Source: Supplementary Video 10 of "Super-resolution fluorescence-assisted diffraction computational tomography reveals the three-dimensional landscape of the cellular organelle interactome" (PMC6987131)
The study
The authors built a microscope that combines label-free three-dimensional optical diffraction tomography (ODT) with super-resolution fluorescence (2D Hessian structured illumination), and use it to film organelles and their contacts in living cultured cells.

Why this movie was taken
It belongs to a set on how mitochondria behave beside other organelles; here, the nuclear membrane. Only ODT is used, with no fluorescent label. The cells are presumably COS-7 (monkey kidney line), untreated; the text does not state the line for this movie. Grey level shows refractive index difference (Δn, -0.013 black to 0.027 white), so denser material is brighter. Using markers in other cells, the authors identified worm-like tubules as mitochondria, the continuous line enclosing the nucleus as nuclear membrane, and the brightest small vesicles as lipid droplets. Single panel: a wide view (scale bar 5 µm) at the start, an enlarged view (2 µm) at the end. The clock, read as min:s, runs from 00:00 to 33:10; volumes are probably about 5 s apart.

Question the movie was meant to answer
What shapes and movements do mitochondria show in different parts of the cell over time, and how does the nuclear membrane behave?

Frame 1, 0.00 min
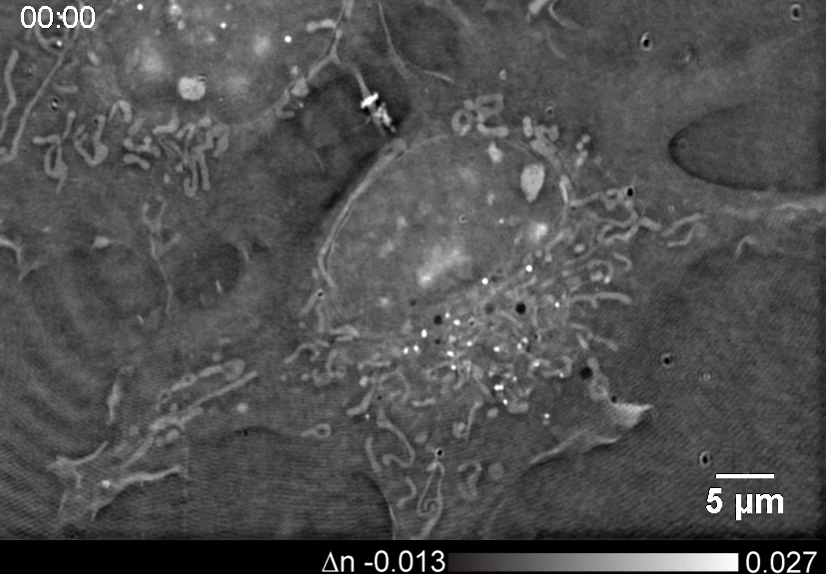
These cultured cells, presumably COS-7, are untreated, and organelle density supplies the contrast. Mitochondria stand out because their protein-packed matrix and folded inner membranes are denser than cytosol. In mammalian cells generally, they move on microtubules by kinesin and dynein and reshape by fusion and fission, so the network's form reflects both transport and remodelling. The movie will test whether those behaviours differ between the crowded nuclear surroundings and the periphery, and whether the nuclear envelope, stiffened by lamina but loaded by the cytoskeleton, stays still.

At the start, the central cell has an intact, smoothly rounded interphase nucleus with dense inclusions, probably nucleoli. A long, thin tubule, probably a mitochondrion, follows one flank of the envelope closely, though proximity alone does not prove a tether. The mitochondria crowd to one side of the nucleus, probably around the microtubule-organizing centre, mixed with bright lipid droplets and round, low-index bodies that are probably fluid-filled vacuoles. Farther out they are sparser and more separate: short rods, curved tubules and a few loops. The network is neither uniformly fragmented nor swollen, which argues against gross stress. The neighbouring cell also keeps contorted mitochondria near its nucleus. Motion cannot be judged yet.

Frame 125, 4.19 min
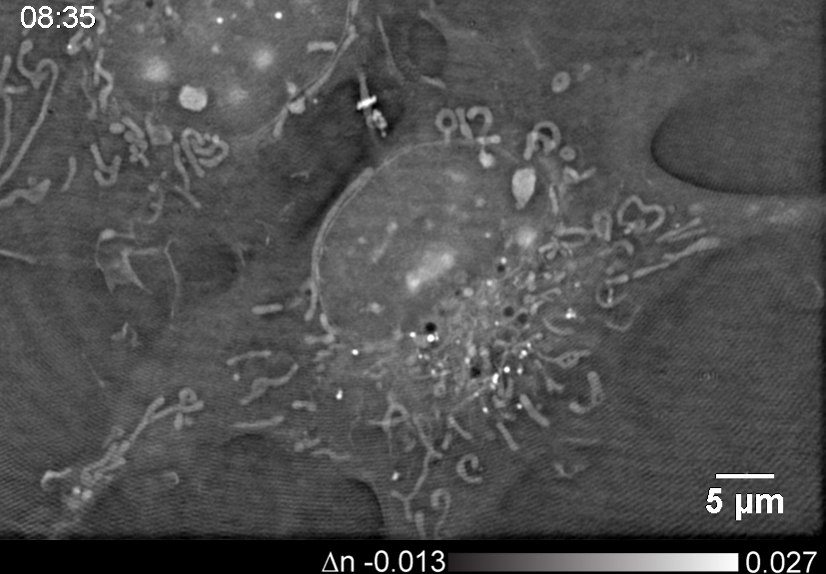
The mitochondria are remodelling continuously while the nucleus holds its shape, so the difference between regions is now visible. Over about 8.5 min by the clock, the peripheral tubules bend, curl and reorient. Some straighten and line up toward the cell's lateral extension, as expected for microtubule-guided transport, while those at the nuclear pole opposite the droplet-rich cluster remain mostly looped or hooked. The density of mitochondria does not fall, so this is turnover of form, not breakdown; fission and fusion are likely but hard to separate from tubules crossing or leaving the plane.

The long tubule still hugs the envelope and seems to have slid a few micrometres along it, which suggests confinement or a sliding contact more than a fixed tether. The nucleoli keep their arrangement, and the envelope stays smooth. Beside it, lipid droplets and vacuoles shuffle locally without dispersing. Dense folds at the cell margin, probably actin-driven ruffles, shift and flatten.

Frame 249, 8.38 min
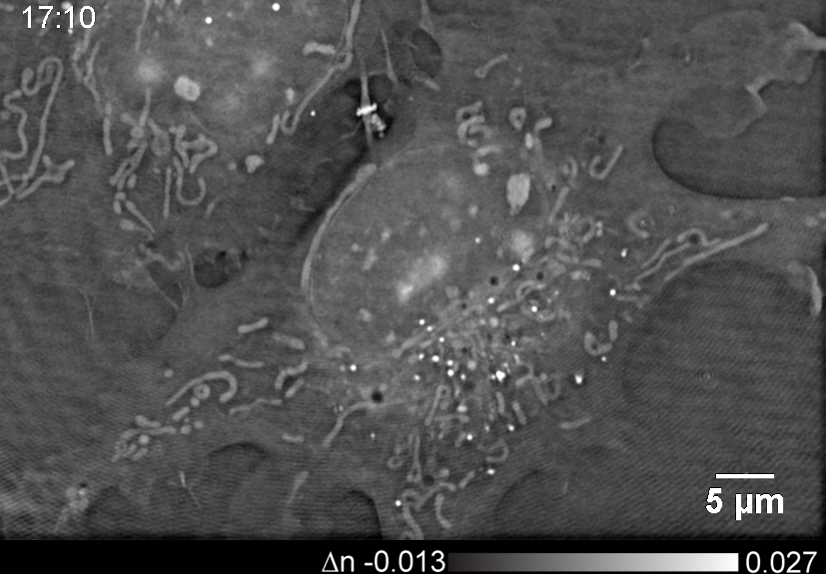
The cell is redistributing its mitochondria in opposite directions in its two extensions. In the lateral one, tubules lengthen outward along its axis until about 16 min by the clock, when the leading tip comes close to the edge of view. It then draws back about 5 µm by 17:10. In the opposite extension, the chain draws several micrometres toward the nucleus and becomes shorter rods and an arc, leaving a few small round bodies behind. Shifting kinesin-dynein balance on microtubules probably drives this, with some fission, though local retraction of the cell could also carry the chain inward. Mitochondria at the nuclear pole still hook and uncurl with little net travel.

The lipid droplets spread more widely, some out among peripheral tubules, but the number in view stays at roughly 20 to 30. That fits dispersal of existing droplets along the cytoskeleton, with some moving through the plane, and gives no sign of new synthesis.

The nuclear envelope stays smooth, shifting about a micrometre with the nucleoli, so the nucleus is nudged rather than deformed. The long tubule still follows it, though its upper end briefly thickens and lifts, supporting a loose contact. Dense ruffles, probably actin-driven, rise and shift along the cell margins.

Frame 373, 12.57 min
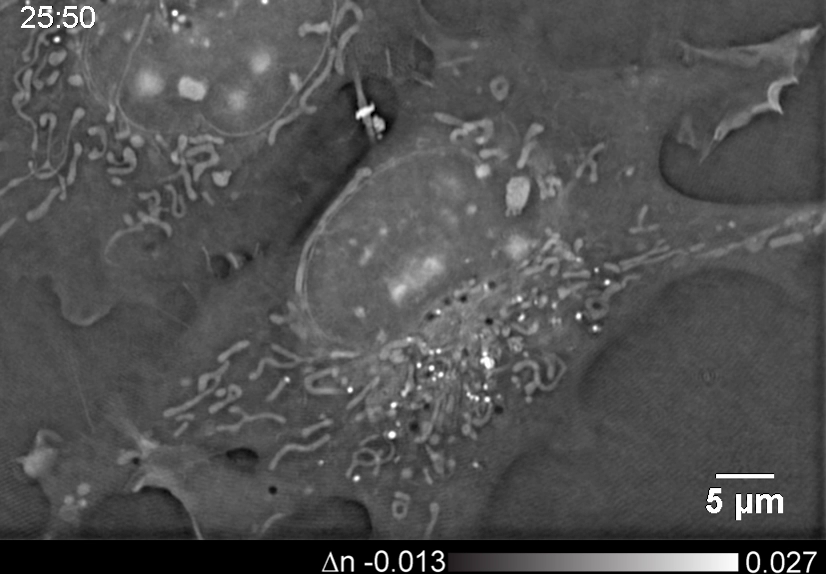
The cell is now sending mitochondria far along its lateral extension, so the shortened reach I noted there was only a pause. Between about 20:30 and 21:30 on the clock the leading tubules run out to the edge of view again, and by 25:50 a narrow, end-to-end file follows them, probably moved outward on bundled microtubules by kinesin. At its base, near the nucleus, tubules coil into a tight tangle around 23:00 and then open out; some may have fed the file, but I cannot trace individuals.

In the opposite extension, mitochondria elongate near 21:30, then become shorter, roughly parallel tubules whose outermost reach lies several micrometres closer in. Below them a folded sheet, probably an actin-driven lamella of this cell or a neighbour, rises near 23:00 and spreads over the cell-free gap, which shrinks to a small hole by 25:50. The cell margin beneath the lateral extension retreats meanwhile, so the cell is reshaping its outline as it redistributes organelles, and retraction probably carries some of them inward.

The nuclear envelope stays smooth and the nucleoli hold position. Its flanking tubule now reads as a separate parallel line, fitting a loose association.

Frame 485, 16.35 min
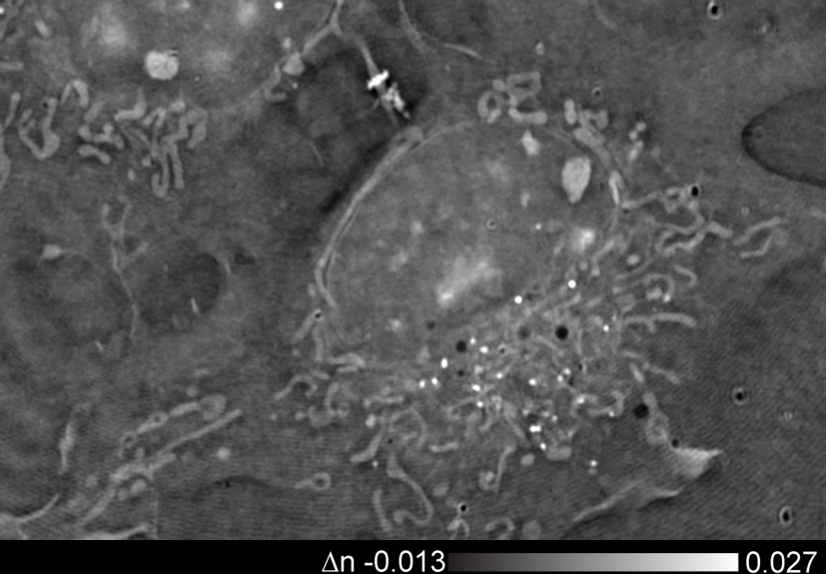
The cell partly withdraws its mitochondria from the lateral extension. The narrow file loosens into staggered rods and bent tubules, its distal members become short, broad ovals, and by the end of the wide recording at 33:10 the outermost lies roughly 4 µm back from the edge of view. Inward dynein-driven transport, local compaction or both could do this; I cannot separate them. At its base, a ring-like mitochondrion with a tail closes its hole near 28:20. The tail curls and is lost by about 30:30, leaving a smooth oval body that bends into a hook after 31:30. It can be followed throughout, so one organelle probably compacted rather than being replaced.

Below the droplet cluster, tubules fan toward the margin and some curl into closed loops. A dense flap, probably an actin ruffle, rises near the margin beneath the extension after 29:45.

The nucleoli keep their arrangement and no deep dent forms in the envelope, so this traffic does not visibly deform the nucleus.

The last, clockless view is the opening moment, 00:00, beginning to enlarge. Its sparse extension is therefore the starting state, before the file formed, and the long mitochondrion lies against the envelope as it did then.

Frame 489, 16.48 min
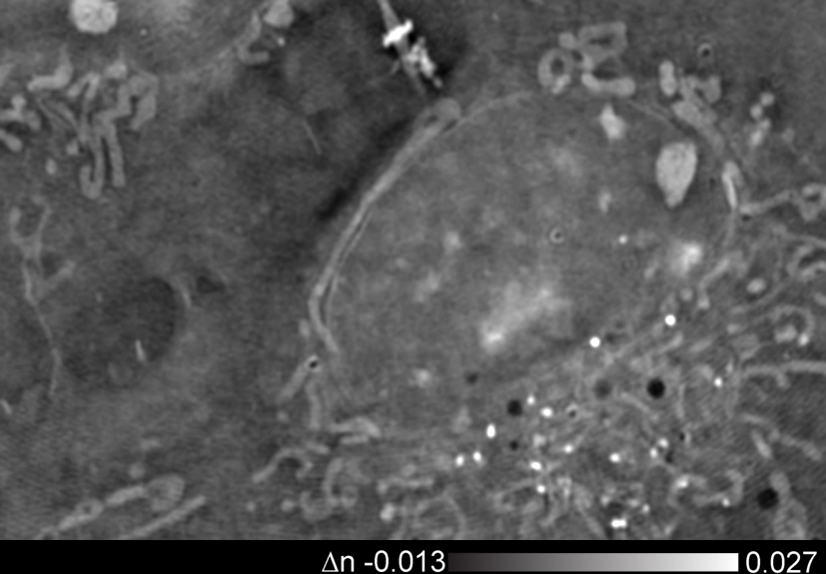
No organelle visibly moves here: the mitochondria, nucleoli and even the small lipid droplets keep the same arrangement while the view enlarges, because this is the opening moment held and magnified. It says nothing about whether movement has stopped.

The closer view does clarify how the mitochondrion lies against the nucleus. The envelope continues from the nuclear pole as a thin, smooth line, while the mitochondrion outside it is thicker and ends bluntly near that pole. A narrow gap separates them along the lower flank, but they merge higher up, so their spacing varies along the shared contour. This fits the loose association I proposed, though contacts between mitochondria and the related endoplasmic reticulum span only about 10-30 nm (PMC7314981), too fine to resolve here, so local tethers remain possible. The mitochondrion does not visibly dent the envelope. Loops and short, blunt tubules cluster at the pole, whereas thinner tubules interweave with droplets and vacuoles on the opposite side.

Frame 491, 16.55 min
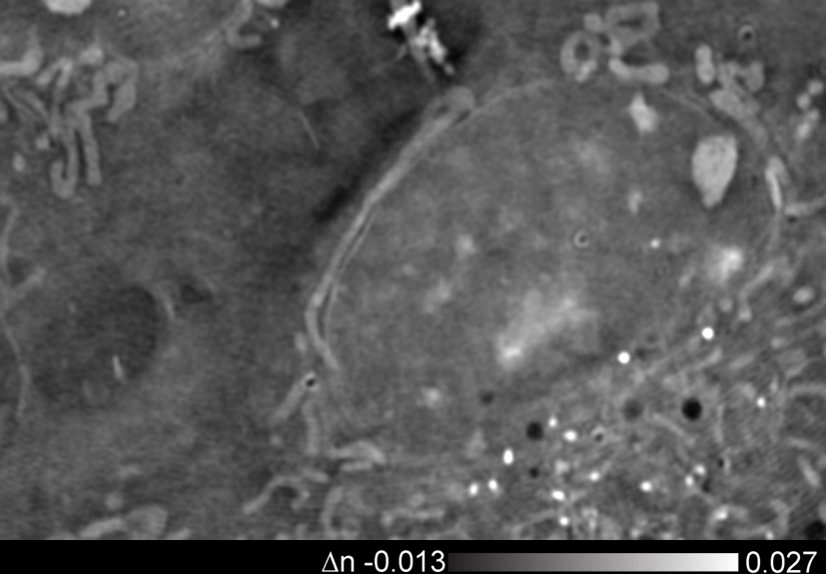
The cell shows no new movement: this is still the opening moment, enlarged further, so it gives no information on speed or stopping.

The magnification does show that the long tubule is not the only mitochondrion beside the nucleus. On the opposite flank, the envelope runs as a faint thin line past the dense teardrop-shaped body, probably a nucleolus, and thicker, probably mitochondrial tubules lie just outside it. A short dense rod sits on the envelope's line there. In the first minutes of the wide recording it was joined by a thick, curved tubule lining the same stretch, so it is more likely part of a mitochondrion pressed against or overlapping the envelope than a fold of the envelope itself. Along the first flank, the long tubule and envelope run close together, separated by a narrow slit along the lower part. Mitochondria thus lie near the nucleus at several places without visibly indenting it, consistent with a lamina-supported envelope, though the lamina itself is not seen.

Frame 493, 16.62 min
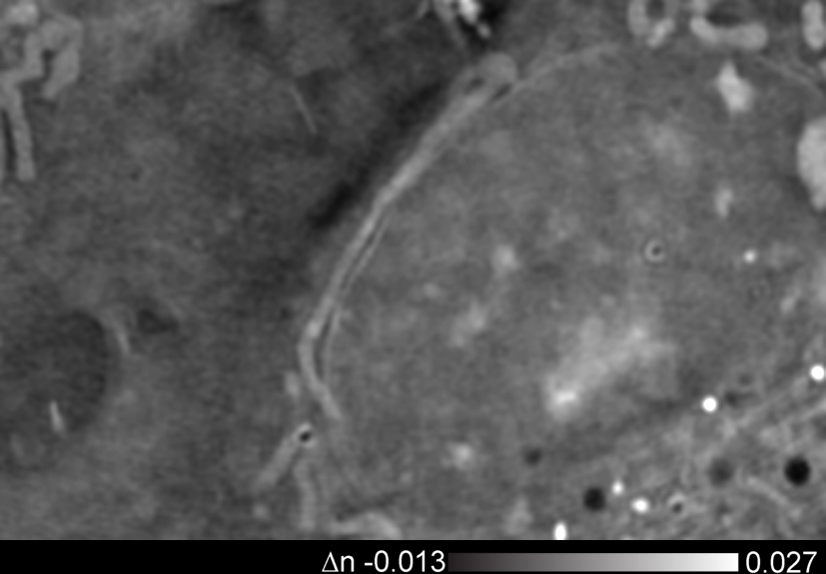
The cell shows no new movement: the mitochondria, nucleoli and droplets keep their relative positions as the view enlarges again, because this is still the opening moment.

What the closer view adds is the form of the contact along the nucleus. The gap between the long mitochondrion and the envelope is a narrow, lens-shaped slit along the lower flank. The two lines merge above it and converge again where the mitochondrion bends inward. The mitochondrion therefore follows the envelope closely but bows away in one stretch, as a flexible tubule might if held at a few places or merely confined there. Merging lines could also reflect limited resolution or overlap in depth.

Its upper end is broad and appears to curl back on itself, perhaps a tight hairpin. Beyond it, the envelope continues as a thin, smooth line, undented by its neighbour.

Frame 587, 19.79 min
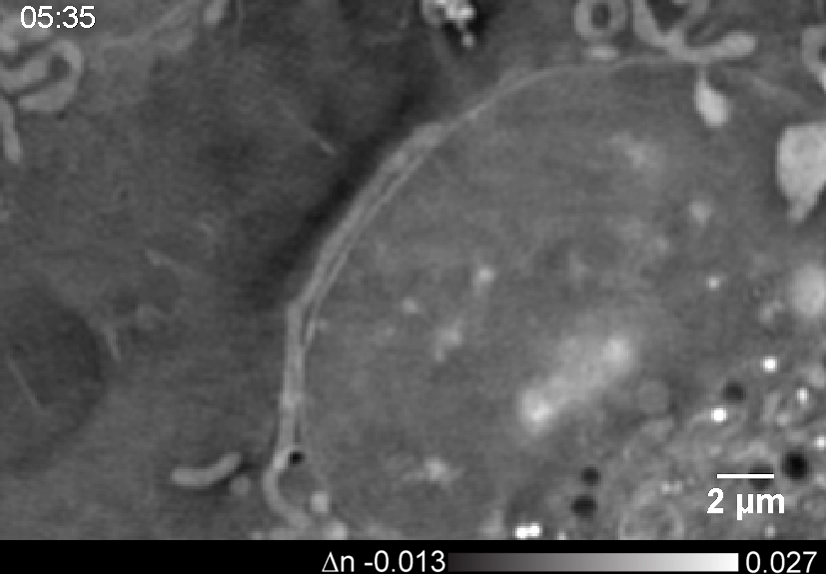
The long mitochondrion slides along the nuclear envelope while staying closely aligned with it. The clock has restarted and reads 05:35, so this is the first part of the recording enlarged. Between about 00:50 and 01:40 the mitochondrion's upper end lifts off the envelope. From about 02:25 it withdraws from the nuclear pole by some 2-3 µm, leaving the envelope there as a bare, thin, smooth line, while the lower end extends and curls. A bulge near 03:30 is gone by 04:30, probably a passing fold rather than lasting swelling. Motors, probably along microtubules beside the nucleus, would explain this better than a fixed tether.

At the lower end, a short rod meets the long tubule, then lies apart by 05:35; fission or simple separation could explain this.

The nucleus shifts about 1 µm with its nucleoli, without visible denting. A small dense body near the pole, separate from the large teardrop-shaped one, tapers to the envelope, fitting a nucleolus anchored there, though it could also lie against the nucleus from outside. Mitochondria at the pole re-form loops and branches with little net travel.

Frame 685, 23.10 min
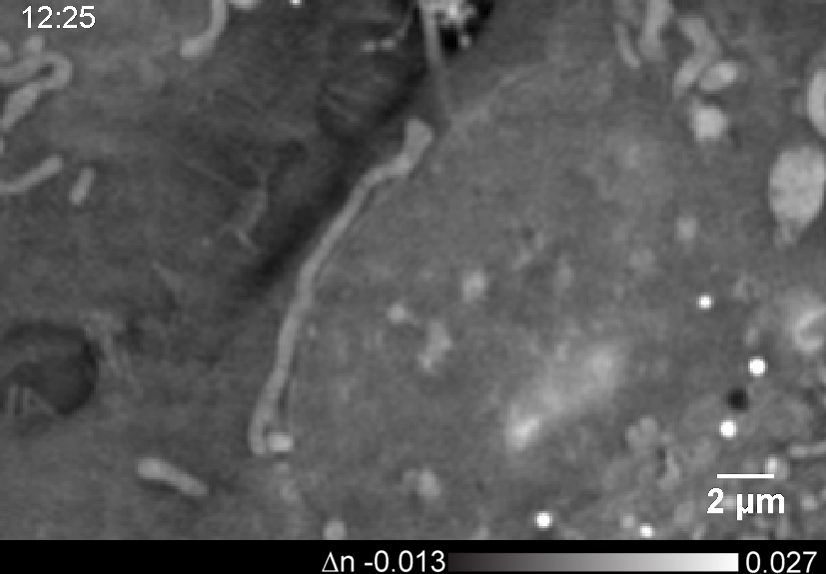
The long mitochondrion stays beside the nucleus while its lower end actively probes and reshapes. By 06:45 that end has forked, and a thin side branch reaches outward until, near 09:05, it appears to meet the short rod lying in the cytoplasm. By 10:10 the branch has drawn back and the rod is separate again. A motor pulling out a thin tubule would explain this; brief fusion is possible, but density alone cannot show membranes or contents joining. The remaining end folds into a hook, and by 12:25 it lies about 2 µm closer to the pole than at 05:35. The upper end holds its level for most of the interval, then kinks outward by 12:25, which argues against a continuous tether.

At the pole, looped mitochondria give way to shorter tubules, perhaps through fission.

The envelope and largest nucleolus fade together at 12:25, while other nucleoli keep their arrangement. The nucleus has probably shifted relative to the imaged plane; this is not envelope breakdown.

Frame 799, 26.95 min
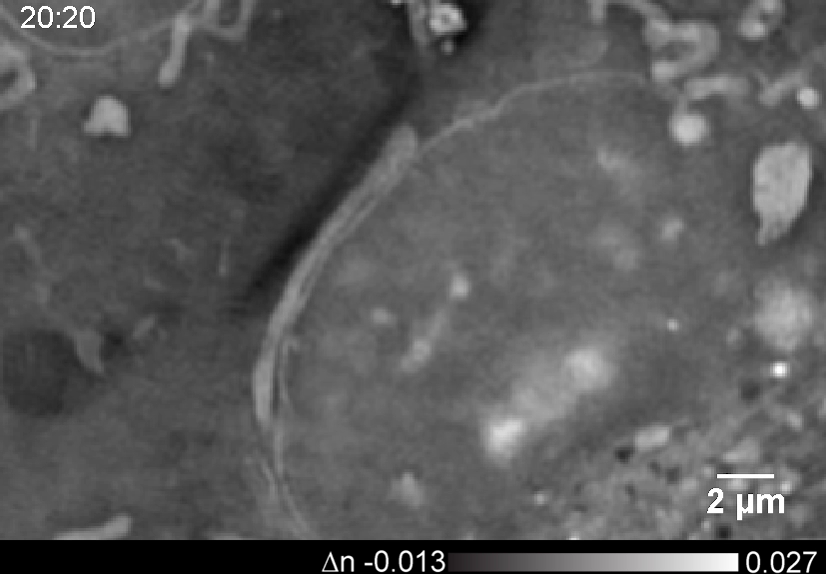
The long mitochondrion relaxes back against the nucleus and shortens slightly. By 13:50 its upper kink has settled along the envelope. Its lower hook opens and is gone by 15:05, leaving a blunt end roughly 1 µm closer to the pole. The upper end folds briefly near 16:20, then straightens, staying within about a micrometre of the same site. This looks like motors and membrane elasticity reshaping a confined tubule, perhaps held locally near the top, though earlier sliding argues against a permanent anchor.

The detached short rod pivots, then moves about 3 µm away from the nucleus by 20:20, so any earlier joining was transient.

The envelope returns as a continuous line, supporting a shift relative to the imaged plane rather than breakdown. By 20:20 droplets fade while a neighbouring cell's envelope probably appears, so the plane seems to have shifted again. There the envelope shows a slight ripple near the pole and paired thin lines below the mitochondrion, perhaps shallow folds or adjacent ER. "Smooth" therefore needs qualifying, but no deep dent forms.

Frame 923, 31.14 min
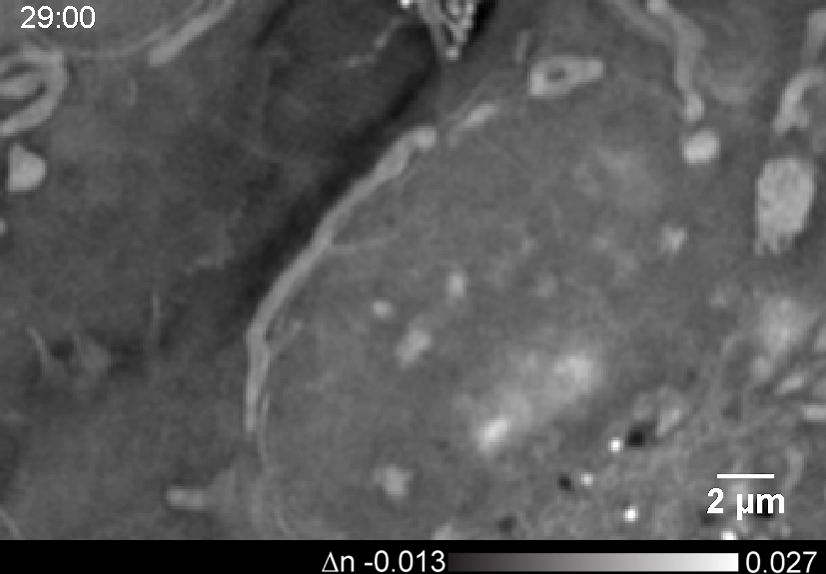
The long mitochondrion stays pressed along the nuclear flank while changing shape, with almost no net travel. Its upper end swells into a rounded knob around 21:55-23:15, then flattens into a thinner, kinked tubule by 29:00. A low-density strip just outside it persists and broadens toward the pole, perhaps thin cytoplasm or the gap between cells. Confinement in that narrow space could help hold the mitochondrion here without continuous tethers.

Below its lower end, several short tubules push up from about 22:00, spread like fingers and curl, and only one clear rod remains by about 26:30. None forms a clear junction with the long mitochondrion.

The envelope is a clear single arc until about 27:00, when two faint arcs overlap beside the mitochondrion's upper end. By 29:00 it is patchy and fine lines, one about 2 µm long, reach inward across the nucleus. These are probably shallow wrinkles or folds on a sloping surface, though an invagination or a plane shift remains possible. A ring-shaped and a short mitochondrion now appear at the pole, while the nucleoli keep their arrangement.

Beside the nucleus, two vacuoles meet near 27:25 and appear as one at 29:00, through fusion or overlap, as droplets shuffle around them.

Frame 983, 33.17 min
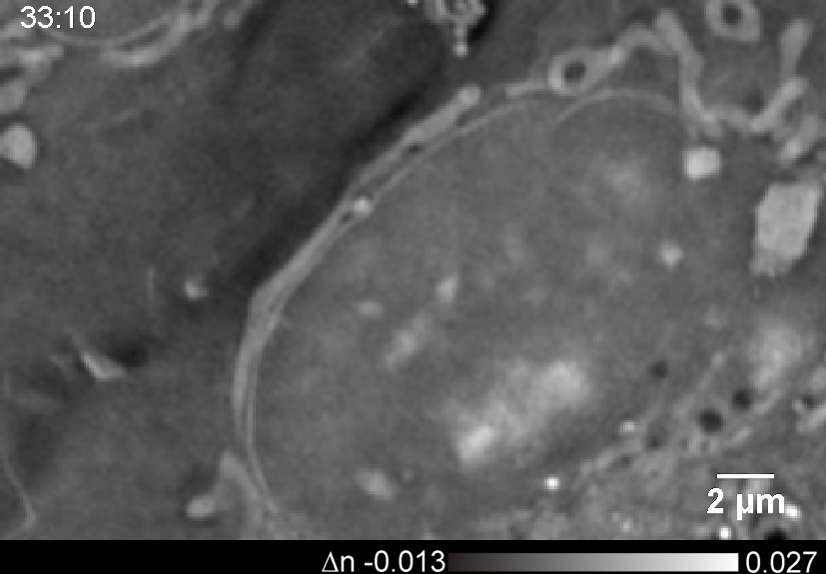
The long mitochondrion resumes sliding along the nucleus: its upper end advances about 2 µm toward the pole, mostly after 31:05, while its lower end barely moves, so it stretches rather than being carried whole. Motor pulling on one end would fit, and it weakens my idea of a local hold near the top. Slits reopen between mitochondrion and envelope, and by 33:10 a small dense granule, perhaps a lipid droplet, sits between them.

The fine inward lines fade by 32:25 and the envelope sharpens, favouring reversible wrinkles or a changed plane over a lasting invagination. At the pole two envelope arcs again overlap from about 32:30, probably a shallow fold that recurs, while the nucleoli keep their arrangement.

The polar ring mitochondrion reads as a rod, then a U, then a ring again, perhaps by tilting or curling. From about 32:00 it adjoins a branched chain; fusion is possible but unproven.

Two vacuoles again lie side by side at 30:20, so the earlier merger was perhaps overlap, though another may have entered the plane.

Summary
The untreated cell remodels its mitochondria continuously around a nucleus that keeps its rounded shape. The movie shows one 33-minute recording twice, wide and then enlarged. Mitochondria crowd one side of the nucleus with droplets and vacuoles, probably near the microtubule-organizing centre. Tubules advance and draw back along the lateral extension: they near the edge of view at about 16 min, shorten by 17:10, reach the edge again by about 21:30, form a narrow file by 25:50, and lie roughly 4 µm back by 33:10 as shorter, broader bodies. In the opposite extension the mitochondria draw several micrometres inward, through transport, cell retraction or both. At the nuclear pole, mitochondria hook, curl and form rings with little net travel.

One long mitochondrion accompanies the nuclear flank throughout. It withdraws from the pole after 02:25, forks and hooks between 06:45 and 12:25, thickens at one end around 21:55-23:15, and advances again mainly after 31:05, ending at least as far toward the pole as it began, judged against the nucleoli. Motors on microtubules probably drive this, but neither is visible. The nucleus drifts steadily by about 3 µm over the recording, toward this mitochondrion's side, and the mitochondrion keeps alongside it. A little of that drift may be of the stage. The envelope wrinkles slightly and never indents deeply.

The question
The movie answers this partly. Shape and movement differ by region: long, aligned tubules in the lateral extension, interwoven ones beside the droplets, looped ones at the pole, and one extended along the nuclear flank (wide views at 00:00 and 25:50; enlarged views at 12:25 and 33:10). The envelope remains a gently curved boundary that travels slowly with the nucleoli. Its brief fading at 12:25 and the fine lines around 29:00 are reversible and may reflect shifts relative to the imaged plane; overlapping arcs at the pole near 27:30 and 33:00 suggest shallow folding. Fusion, fission and true membrane contact remain unresolved without labels, individual mitochondria are rarely traceable, and only one central cell is followed.

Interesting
First, the flanking mitochondrion stays aligned as the nucleus drifts about 3 µm, yet its ends move independently: late on, the upper advances about 2 µm while the lower barely moves. This could mean motors pull one end while local contacts or a narrow space confine the rest. The movement is clear, the cause uncertain. In COS-7 cells KIF5B pulls thin tubules from the tips or sides of mitochondria (PMC7478960), which would fit the forked end too. Imaging microtubules and an envelope marker, depolymerizing microtubules and examining the gap by electron tomography would test it.

Second, the nucleus contains one large, sharp-edged, very dense body besides diffuse ones, with a smaller one near the pole. The large one is teardrop-shaped at 00:00 and blockier at 33:10, and the neighbour has a similar body. It may be a distinct nucleolar state or another compartment overlying the nucleus. The shape change is fairly sure, though tilt may contribute; the identity is not. Nucleolar markers and full depth stacks would tell.

Third, polar mitochondria form rings at both start and end, so imaging stress alone is an unlikely cause there. But at the base of the lateral extension one ring closes into a smooth oval after 28:20, and distal mitochondria broaden late. This could be curling and local compaction, or mild late stress. Matrix photoactivation and membrane-potential dyes would test continuity and health.

